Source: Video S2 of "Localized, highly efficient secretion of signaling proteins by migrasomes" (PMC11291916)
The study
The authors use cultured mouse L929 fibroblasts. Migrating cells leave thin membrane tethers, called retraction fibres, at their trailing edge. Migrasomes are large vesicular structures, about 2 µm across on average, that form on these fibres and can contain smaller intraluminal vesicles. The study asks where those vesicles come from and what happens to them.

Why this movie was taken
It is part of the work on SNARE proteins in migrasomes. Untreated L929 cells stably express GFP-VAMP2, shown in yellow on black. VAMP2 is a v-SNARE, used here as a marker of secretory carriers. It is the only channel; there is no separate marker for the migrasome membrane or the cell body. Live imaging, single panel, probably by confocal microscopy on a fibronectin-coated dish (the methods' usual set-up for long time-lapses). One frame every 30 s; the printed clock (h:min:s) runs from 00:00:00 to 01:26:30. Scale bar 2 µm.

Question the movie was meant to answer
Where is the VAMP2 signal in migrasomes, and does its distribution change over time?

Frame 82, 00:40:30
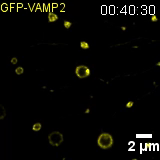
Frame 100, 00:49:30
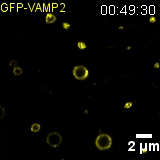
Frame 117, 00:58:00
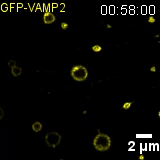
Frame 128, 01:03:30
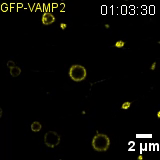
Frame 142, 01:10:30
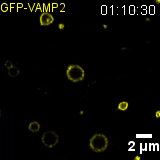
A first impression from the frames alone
The migrasome with the mobile VAMP2 cluster keeps its rim VAMP2 while its surface more than doubles. Seen: the compact migrasome widens from about 1.7 to 2.5 µm, its rim stays bright, and its internal or wall-attached cluster becomes smaller and more intermittent. The large round and junction rims fade over the same period under the same illumination. My earlier measurements gave about 2.3-fold more surface for only about a fifth less typical rim signal. Inference: dilution and bleaching should have dimmed this wall much more, so VAMP2 was probably added to it. The most plausible local source is the cluster, through intraluminal vesicles fusing with the wall. Vesicles spread thinly under the wall, or a change in the height of the optical section, would look similar.

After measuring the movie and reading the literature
One swelling migrasome keeps its VAMP2 wall bright
In one movie, one migrasome roughly doubled the VAMP2 on its outer wall as it swelled while four older or dimmer neighbours stayed flat or faded; this fits the source paper's vesicle-fusion model, but the movie cannot show that the visible cluster was the source.

A migrasome that swells without receiving new VAMP2 should show a steadily paler wall. The first reader saw one, on the middle fibre (M), that stayed bright, and proposed that its mobile cluster fed the wall. Two things must be said first. Nothing in this movie can test fusion directly: there is no membrane marker, no z-stack, no fusion reporter and no SNARE block. And the added statistical test came out against the cluster as a specific cause.

What is seen holds. From frames 82-91 to 165-174 M's wall radius grows 1.49-fold, yet typical rim signal falls only to 0.86, so total rim VAMP2 rises about 1.9-fold. In four of four comparison migrasomes rim density falls to half or far less. Only J matches M in brightness; the others are so dim that black clipping exaggerates their fading. M's ratio to J rises from 0.92 to 1.50 while J/R stays level, and simulated shells show rim density barely depends on focus. Shared bleaching or focus cannot explain M.

M is not a special kind. J's total rose from about 4,700 to 12,800 while it held bright clumps, then levelled and fell, and T gained over frames 101-160. M itself diluted before frame 82 and dipped in frames 121-140.

The cause is less clear. Wall total rose in 10 of 12 windows with strong cluster signal and in 2 of 19 without, but with a threshold chosen afterwards and with windows from only six migrasomes in one movie. Once size and rim brightness are controlled, cluster signal predicts nothing more (partial 0.03), and brightness alone predicts gain better (0.69). The cluster is also too small: about 3,000 units, unchanged when clipped pixels are left out, against an estimated 12,000-20,000 gained. No cluster drop led a rim rise, though that test is weak. Dispersed vesicles or flow along an invisible fibre may supply most of it. Vesicles docked beneath the wall would look the same as fused ones.

The paper already says that VAMP2 starts as clustered puncta and moves to the membrane as the migrasome grows. Fig. 2h appears to show this migrasome (inference), and its knockdown and pHluorin data support fusion independently. It plots no wall density or budget in the figures I opened (Figs 1, 2, S2). 

So this is a measured version of the authors' own statement, for one migrasome with partial repeats in two others. Z-stacks with a membrane marker would decide where the VAMP2 came from.

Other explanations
1. VAMP2-bearing membrane flowing in along the fibre. For: the cluster falls short, and cluster signal has no predictive power beyond size and brightness. Against: visible fibre signal near M drops from 0.43 to 0.12 after frame 81 while the wall still gains, and fibre brightness does not predict gain (rho 0.18); a fibre below the black clip would be invisible. 0.25.
2. Vesicles spread thinly under the wall, unfused. For: one colour cannot separate them. Against: thin, even final rim; pHluorin on walls in other cells. 0.15.
3. Display clipping or deconvolution makes bright rims keep and dim rims lose. For: brightness is the strongest predictor of gain. Against: M and J start alike (285 and 315) and diverge. 0.08 as main cause.
4. Focus or section height. For: radius reads low off the equator. Against: density barely depends on it, and M separates from J in density alone. 0.07.
5. Bleaching. Common to all; cannot change M/J. 0.02.
6. Smoothing of a folded wall. Would conserve total rim signal, which rose. 0.05.
M being a special kind of migrasome is not supported: J and T also gain at some stage.

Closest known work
Nearest: PMC11291916 (opened): same movie, same claim, qualitative. What is left as new: the numbers, the comparison with four neighbours, the stage correction, and the finding that the visible cluster looks too small.
PMC12408842 (opened in part): review restating SNARE fusion of secretory vesicles with migrasomes and tetraspanin-driven expansion.
PMC9950420 (opened in part): TSPAN4 moves onto swellings as they grow; a different wall protein gained during growth, consistent with rival 1.
PMC7427632 (search opening only): exocytosis adds plasma membrane in growing neurons.

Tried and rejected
A first ring fit with a fixed window read small rings low and was replaced. Rings at the 1.5 px fit bound were not used, so X's x5.9 gain is discarded. T before about frame 100 is affected by the printed label and poor fits; its x0.81 and x3.25 ratios are not relied on. Whole-object totals before frame 60 were not trusted (small objects may lie below focus). The lag-0 correlation of -0.49 is built into the definition of excess. The earlier five-migrasome correlations (0.61, 0.66) are superseded by a check, where they weaken and do not survive control for size and brightness.

